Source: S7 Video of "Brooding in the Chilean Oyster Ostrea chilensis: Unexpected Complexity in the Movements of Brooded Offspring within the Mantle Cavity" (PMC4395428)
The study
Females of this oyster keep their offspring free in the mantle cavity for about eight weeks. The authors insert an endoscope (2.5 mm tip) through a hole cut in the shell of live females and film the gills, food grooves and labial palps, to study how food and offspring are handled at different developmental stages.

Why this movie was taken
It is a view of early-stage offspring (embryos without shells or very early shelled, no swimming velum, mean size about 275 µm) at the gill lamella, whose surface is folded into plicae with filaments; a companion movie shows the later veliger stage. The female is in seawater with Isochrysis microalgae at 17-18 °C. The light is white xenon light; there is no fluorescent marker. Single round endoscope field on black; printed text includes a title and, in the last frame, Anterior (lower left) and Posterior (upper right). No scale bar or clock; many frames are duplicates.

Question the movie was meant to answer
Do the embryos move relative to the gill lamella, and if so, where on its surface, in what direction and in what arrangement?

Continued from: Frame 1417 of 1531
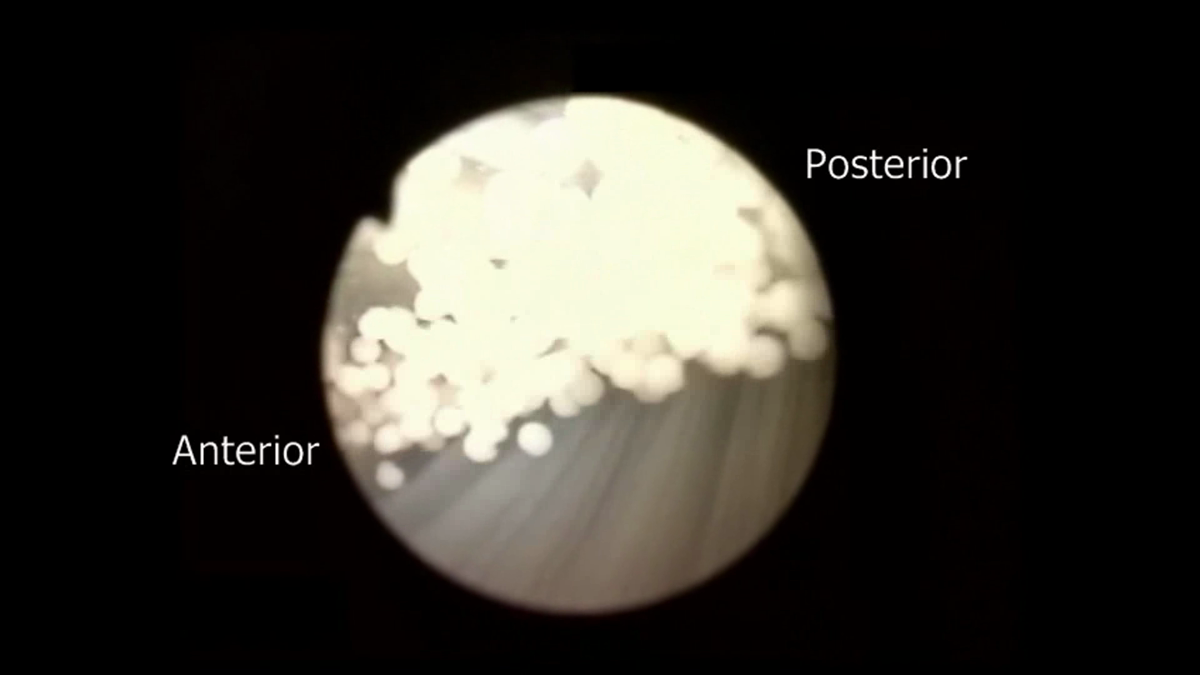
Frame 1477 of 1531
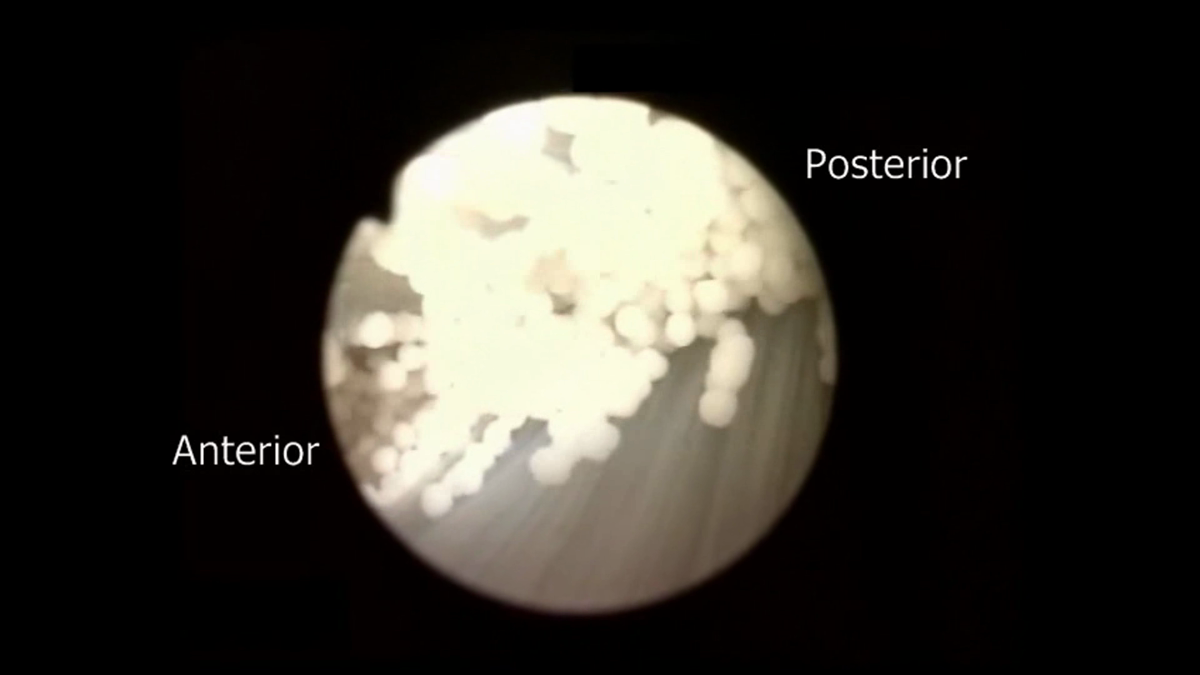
The lamella is again drawing embryos off the crowded brood margin into rows, breaking a broad front into fold-aligned fingers. On the posterior side, a marginal embryo first shifts anteriorly across the folds, then turns and creeps ventrally by about one diameter. Its neighbours fall in behind, forming a row of about three still close to the brood. Farther anteriorly, another row stands out as bare gill opens beside it.

This gradual change from sideways to along-fold travel fits embryos settling into troughs where maternal cilia grip them, although pressure from the mass could still be helping. Crowding can evidently lead to ventral files, but after a delay and once the fast flow has died down.

Some water traffic persists. A blurred embryo enters from the posterior side, sweeps anteriorly past the forming row without disturbing it, and lodges against a pair at the middle of the margin, making a short oblique cluster that keeps sliding anteriorly. That cluster therefore owes its shape to a suspended arrival, not to a trough. Meanwhile the bright upper layer slides anteriorly and ventrally, and gaps behind it expose dimmer embryos beneath, so the brood is still shifting as loose layers.

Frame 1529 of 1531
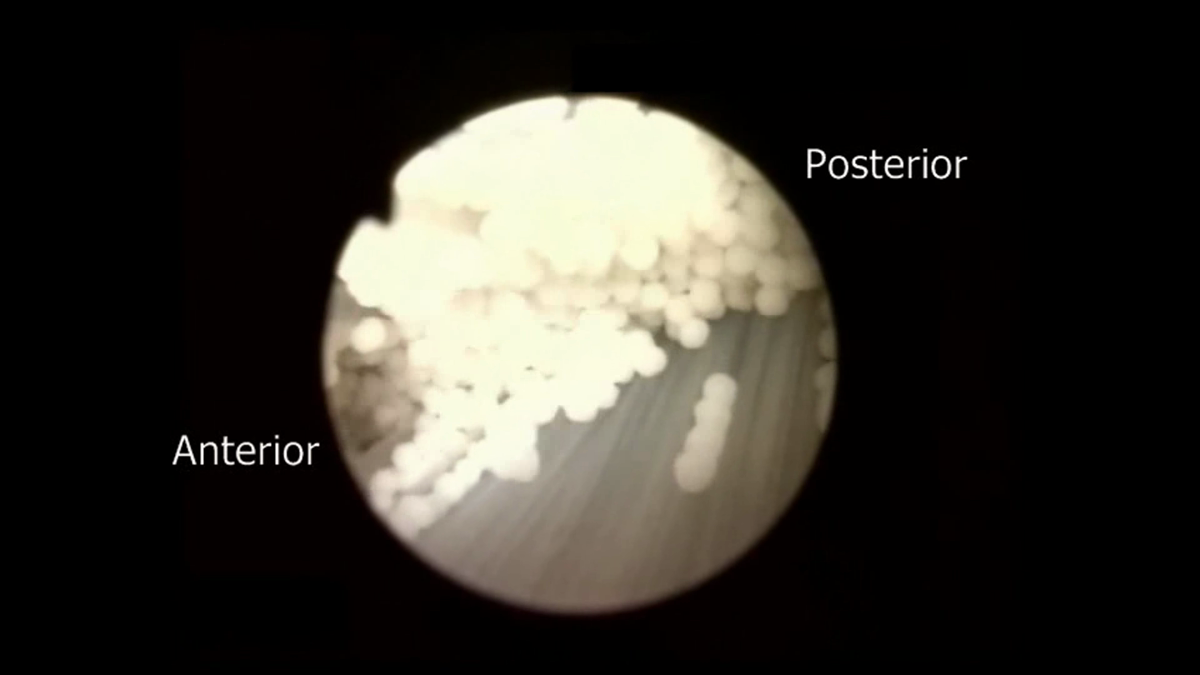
The lamella ends the movie carrying a train of embryos with no crowd behind it. The posterior row, about four embryos long, slides steadily along its fold by about two diameters, keeping its order while bare plicae open between it and the brood. This removes last note's doubt about pressure from the mass for this row; trough cilia probably drive it.

Capture remains local. A pair touching the row's side instead shifts anteriorly across the folds and is absorbed into the margin, while another marginal embryo holds still behind the departing row. The middle cluster keeps sliding anteriorly into its neighbours. These sideways movers probably ride with the upper layer, which shifts anteriorly and ventrally while a seam of dimmer embryos opens behind it.

The movie thus shows two guided routes, ventral along folds and anterior dorsally, amid fast water surges in both directions that scatter embryos and return some to the brood. Arrival at the ventral groove or palps is never clearly seen.

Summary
A brooding oyster keeps shell-less or barely shelled embryos loose against her gill. They have no velum, so directional travel is probably powered by her cilia and currents. From frame 1 to 221, embryos moved ventrally in single files along the plical folds, one file gaining an embryo from the water, while a lone embryo between the files barely moved. From 221 to 293 the posterior file's leading embryos lifted off and swung back dorsally; some later settled again. From 221 to 613, embryos in the dorsal groove streamed anteriorly at a steady pace about four times that of the ventral files. Around 514–523 a brief pulse swept suspended embryos anteriorly across the lamella. A cut at 617–619 brought a dense brood. Ventral rows formed, stalled and broke up until about 1084. Fast surges then moved the loose embryos: posteriorly at 1087–1117, fading by about 1195, posteriorly again at 1294–1357, and anteriorly at 1366–1400. Between surges, ventral trains re-formed (1133–1217, 1444–1529), while other embryos lifted off the lamella and rejoined the brood (1135–1159, 1234–1306).

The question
Largely answered. Embryos clearly move relative to the lamella, because the folds hold their place while rows advance. On the lamella they travel ventrally, in single file along the folds (frames 1–221, 1133–1217, 1444–1529). In the dorsal groove they travel anteriorly, singly or in clumps (293–613; clearest at 397–509). Loose embryos above the plicae move in either direction, across the folds. Trains that keep moving after leaving the brood argue against pushing from behind. The movie does not resolve cilia or reliably separate principal from ordinary filaments, so propulsion and exact track are inferred. Arrival at the ventral groove or palps is never clearly seen here. Without a clock or scale bar, speeds can be compared only with each other.

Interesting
1. Transport is very local: at 141–509 a lone embryo crept while files passed on either side. It may have rested on a plical crest, out of reach of the trough cilia. The contrast in movement is certain, the cause a guess. Placing embryo-sized beads on crests and in troughs, with high-speed imaging of cilia, would test it.

2. Rows of three to six often kept their order after leaving the brood (1053, 1217, 1529). Embryos may stick together through mucus, or the trough may simply hold them in line. I am confident of the rows, unsure of adhesion. Mucus staining, and comparing washed embryos with beads, could separate these.

3. Embryos can leave along a trough and come back through the water above it: at 1234–1306 a train lifted off and embryos moved dorsally to the brood margin. Another movie of this study labels such a cycle, with embryos falling to the dorsal groove, re-attaching to the lamella and moving toward the ventral groove. The return is clearly seen here; whether a steady eddy or the intermittent surges drive it is not. Because surges reverse direction and start within a few images, shell or gill movements are plausible. Valve-gape recording with tracer particles and marked embryos would test this.

